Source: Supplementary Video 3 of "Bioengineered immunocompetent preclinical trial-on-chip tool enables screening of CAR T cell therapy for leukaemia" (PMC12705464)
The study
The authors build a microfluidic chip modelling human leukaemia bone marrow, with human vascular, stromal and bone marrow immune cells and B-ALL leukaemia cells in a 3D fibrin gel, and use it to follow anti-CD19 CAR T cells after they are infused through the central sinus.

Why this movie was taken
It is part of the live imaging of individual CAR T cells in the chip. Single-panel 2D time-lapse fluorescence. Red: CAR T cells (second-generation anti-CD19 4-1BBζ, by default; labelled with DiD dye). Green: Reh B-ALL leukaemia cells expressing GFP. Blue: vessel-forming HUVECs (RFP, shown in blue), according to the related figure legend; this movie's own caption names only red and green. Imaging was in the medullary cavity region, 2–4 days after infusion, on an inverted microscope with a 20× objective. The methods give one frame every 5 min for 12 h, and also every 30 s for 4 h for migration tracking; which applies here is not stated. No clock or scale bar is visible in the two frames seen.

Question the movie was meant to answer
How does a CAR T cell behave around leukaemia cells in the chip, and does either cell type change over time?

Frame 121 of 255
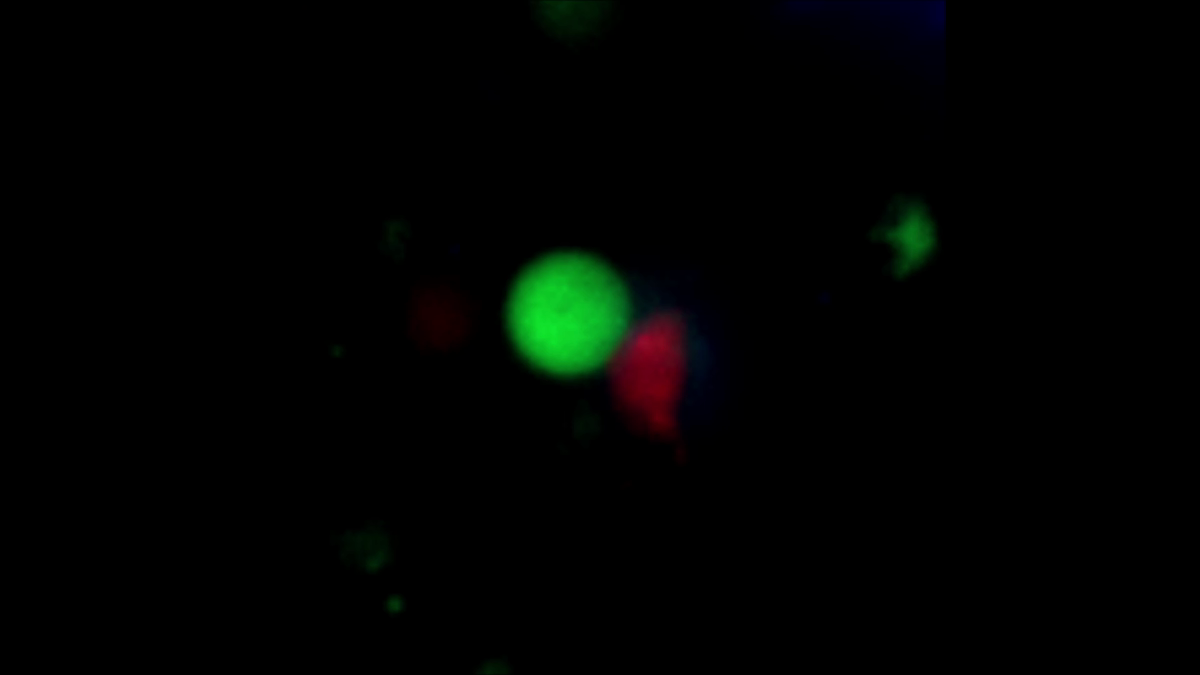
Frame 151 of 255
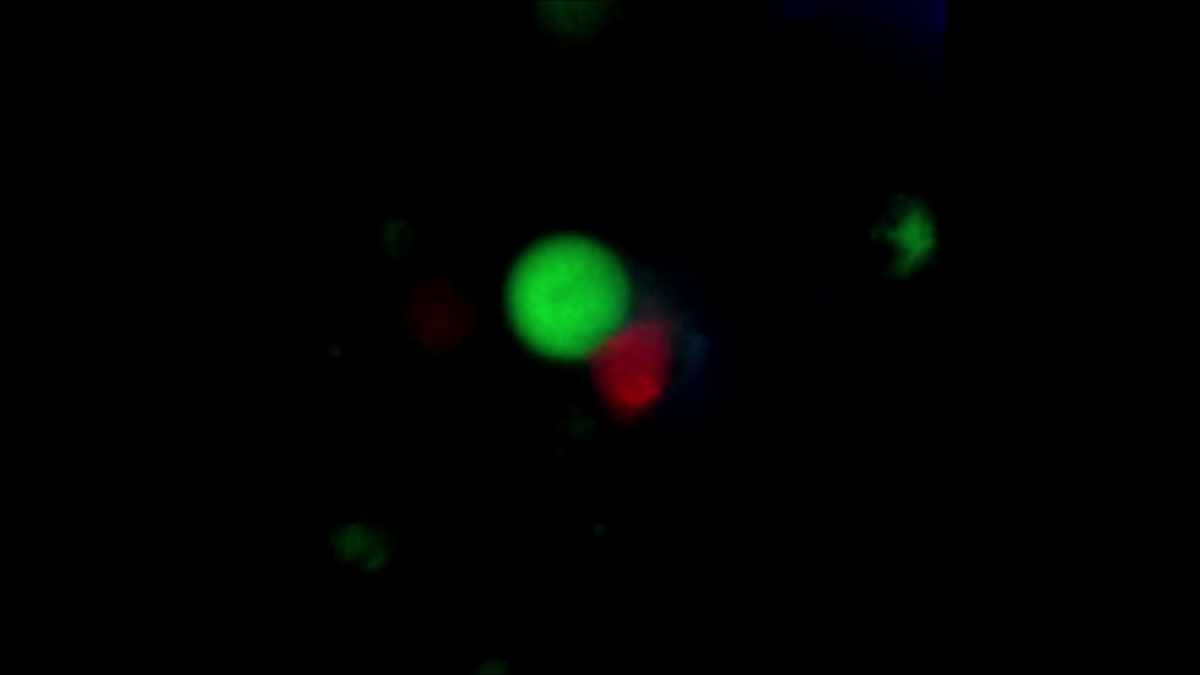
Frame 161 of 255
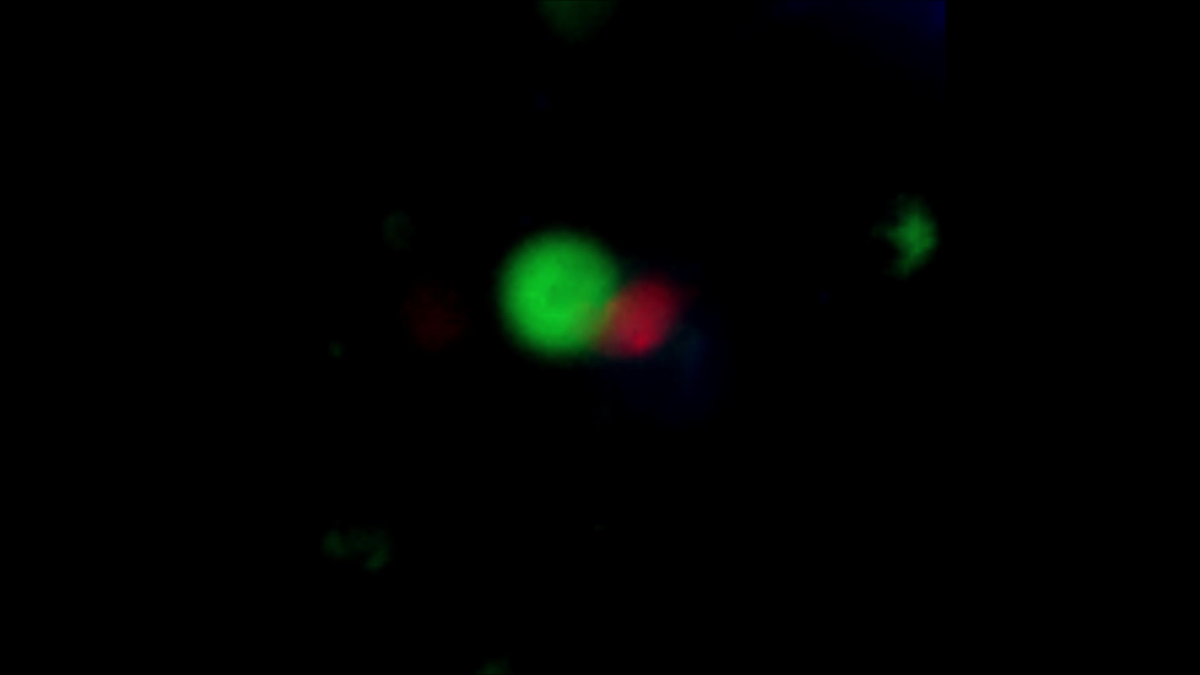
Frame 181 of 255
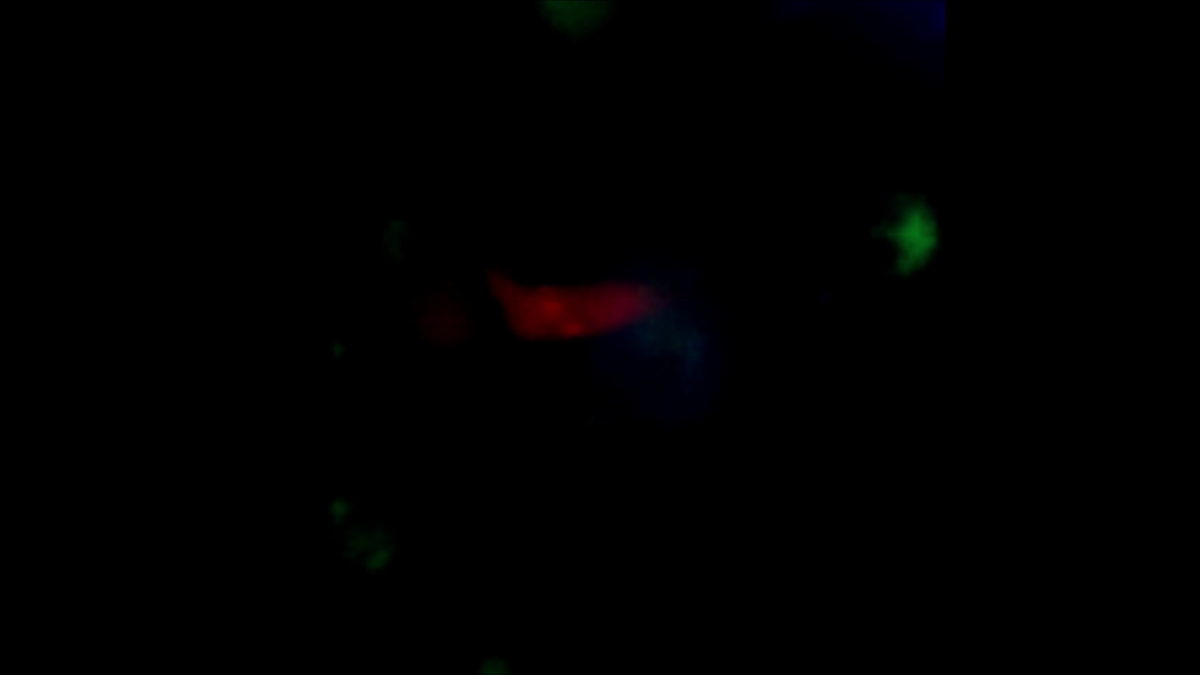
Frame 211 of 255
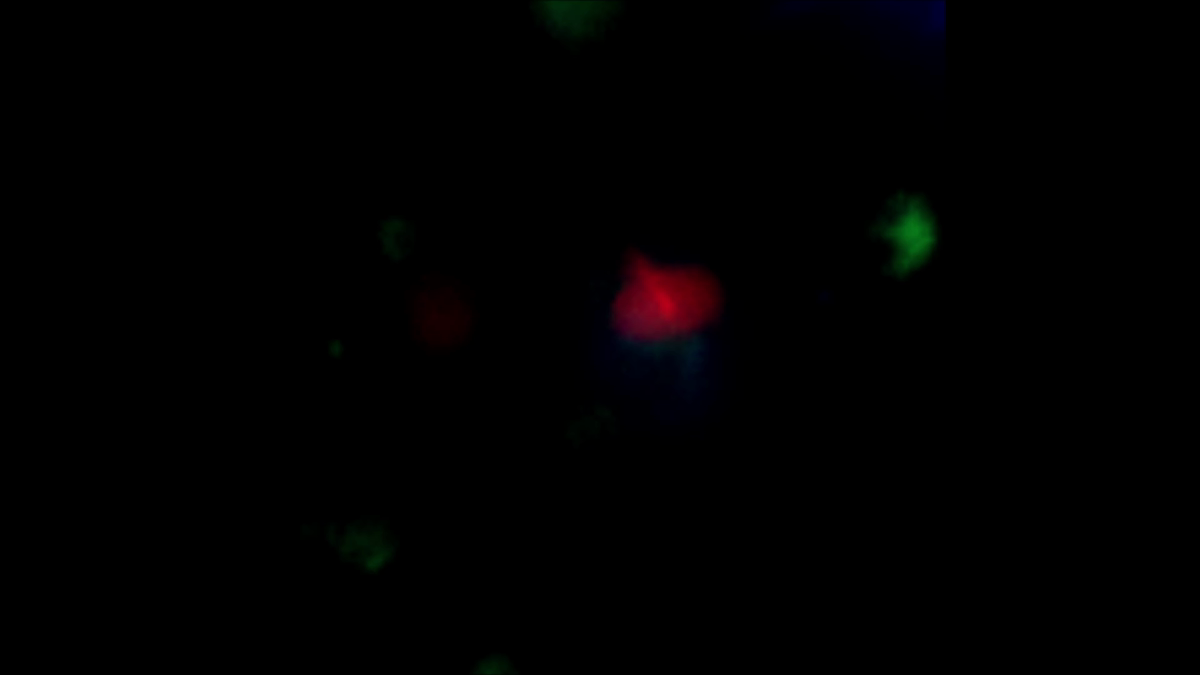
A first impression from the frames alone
The target's GFP vanishes within one image while the T cell lying across it hardly moves. Seen: the target is bright through frame 180 and absent at 181. The elongated T cell keeps nearly the same position and axis, and the distant GFP body stays put and bright. A stage jump or a long time gap should have changed more than this. A dislodged target would have had to leave from under a nearly stationary T cell. Established: cytosolic GFP escapes quickly through large membrane lesions. Inference: sudden lytic release, not slow apoptotic shrinkage. No remnant or death marker confirms it, and weak signal is hidden by the display.

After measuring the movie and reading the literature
Leukaemia cell vanishes from view beneath CAR T
In one movie, one leukaemia cell held by a CAR T cell goes from bright green to invisible between two consecutive images, but it had already been blurring as the T cell slid across it, so bursting cannot be told apart from being pushed out of view.

What cannot be tested comes first: there is no death marker, phase image, second focal plane, timestamp or control movie, so this movie does not show that the leukaemia cell died. The claim covers one cell in one movie (1 of 1).

The disappearance itself is real in the published pixels. The movie holds each of 51 images for five frames. In image 36 the target is bright; in image 37 its disk is black, and it is absent in all later images measured. The static green body hardly shifts and the T-cell outline overlaps its previous one by 81%, so a stage jump or a splice at this step is unlikely. Against a clean step, all channels dim at that same image. Brightness returns three images later without the target.

The first reader missed the run-up. From image 34 the T cell stretches across the target, while the target's edge softens and its centre dims; the static body stays sharp. A blurred copy of the earlier target reproduces this fairly well. The target may thus have been shifting along the optical axis before it vanished. A 22% decline in its estimated GFP could be leakage or clipped halo. The target was also loosely held, moving about 2 um in one earlier step.

Two explanations remain nearly level. Rupture (about 45%) fits the roughly dozen minutes of contact, if images are about 30 s apart, the lack of blebbing, and the T-cell retraction afterwards. Displacement out of the plane (about 43%) fits the blur and the loose target. The cause is untested. The reader's argument that a dislodged cell could not leave from beneath the T cell fails, because the move could be axial.

The opening two images, without a target, probably belong at the end; 1 of 2 other 2D movies shows a similar wrap. If they were a true start, the target would also have entered view in one step, which would weaken the rupture reading.

None of the four other movies showed a comparable event, but contacts were not counted in them. The detector also flagged dim specks vanishing in one step in this movie and in Video 2. One K562 cell in Video 5 seemed to fragment and then look whole again, so it is no clear contrast.

The source paper prints the event in Extended Data Fig. 3c and Fig. 2b and calls it killing. Abrupt GFP loss as necrosis after CTL contact is already known in NALM6 cells, with a caspase reporter to separate the modes (PMC9043813). What is left is a caution about this example: loss from view, preceded by blur, does not alone demonstrate lysis. The Methods say phase contrast was recorded; it could settle the matter.

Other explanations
1) Displacement along z, out of view: about 43%. For: the target blurs while the T cell slides across its projection and static bodies do not blur; the cell is loosely held; only one plane; black clipped. My model gives a displaced cell a peak of only about 7-15 counts at 34-98 um, depending on the aperture assumed, possibly below the unknown black level. Against: needs tens of um in one interval after more than 30 images near one spot; no lateral step seen; panel edge about 35 um away. 
2) Acquisition or assembly fault (focus jump, omitted images): about 10%. For: all channels dim at this image; the first two images seem misplaced. If instead they are a genuine start, the target also popped INTO view in one step, which would favour rivals 1 or 2. Against: T-cell and static-body continuity; brightness recovers at image 40 without the target. 
3) Slow apoptosis or bleaching: about 2%. Against: no fragmentation, and other green bodies remain bright. 
4) GFP uptake or engulfment by the T cell: not measured separately inside the T cell; the target-disk maximum stayed at 3 counts or less, so large-scale uptake is unlikely. Total window green rose from 38k to 66-88k later, alongside the recovered display level and a haze present before the event.

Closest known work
Nearest: PMC9043813 (passages opened). Human CTL against NALM6 B-ALL with a FRET reporter: primary necrosis is parallel loss of GFP and FRET signals with morphological change; secondary necrosis is a sudden drop with volume increase. Same: CTL contact, B-ALL target, abrupt loss of fluorescent protein. Differs: not CAR T, not a marrow chip, many cells, caspase readout. What is left as new here: nothing established; only the caution that this published example is preceded by blur.
PMC10837176 (passages opened): single-cell 19-41BB CAR T killing of NALM6 by Annexin V and granzyme B reporter; no matching GFP-loss result in the passages read.
PMC3171411 (opened): states that sufficient perforin readily causes target necrosis, lower doses deliver granzymes without propidium entry.
PMC8410835 (opened): abstract says lethal hits to B lymphoma are yes/no; solid-tumour targets leak NLS-GFP reversibly.
PMC4011687 (opened): CTL and keratinocytes with caspase dye; distant.
PMC9433104 (search result only): CD19 CAR T nanowell time-lapse.

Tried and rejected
Stage jump, splice at 36-37, display scaling alone, and bleaching as full explanations. Images 1-2 as a true 'before' state: probably end-of-movie images. A similar wrap appears in 1 of the 2 other 2D movies (Video 1: first image correlates 0.93-0.98 with the last images, 0.785 with the second; Video 2 shows none), and continuity of the blue signal across images 2-3 speaks against it, so it is likely but not proven. Progressive GFP loss as proof of leakage: blur plus clipped black can produce it. The reader's argument that a dislodged cell could not leave: fails, since the move could be axial. Out-of-focus limits rest on an assumed aperture and unknown black level, so they cannot exclude displacement.

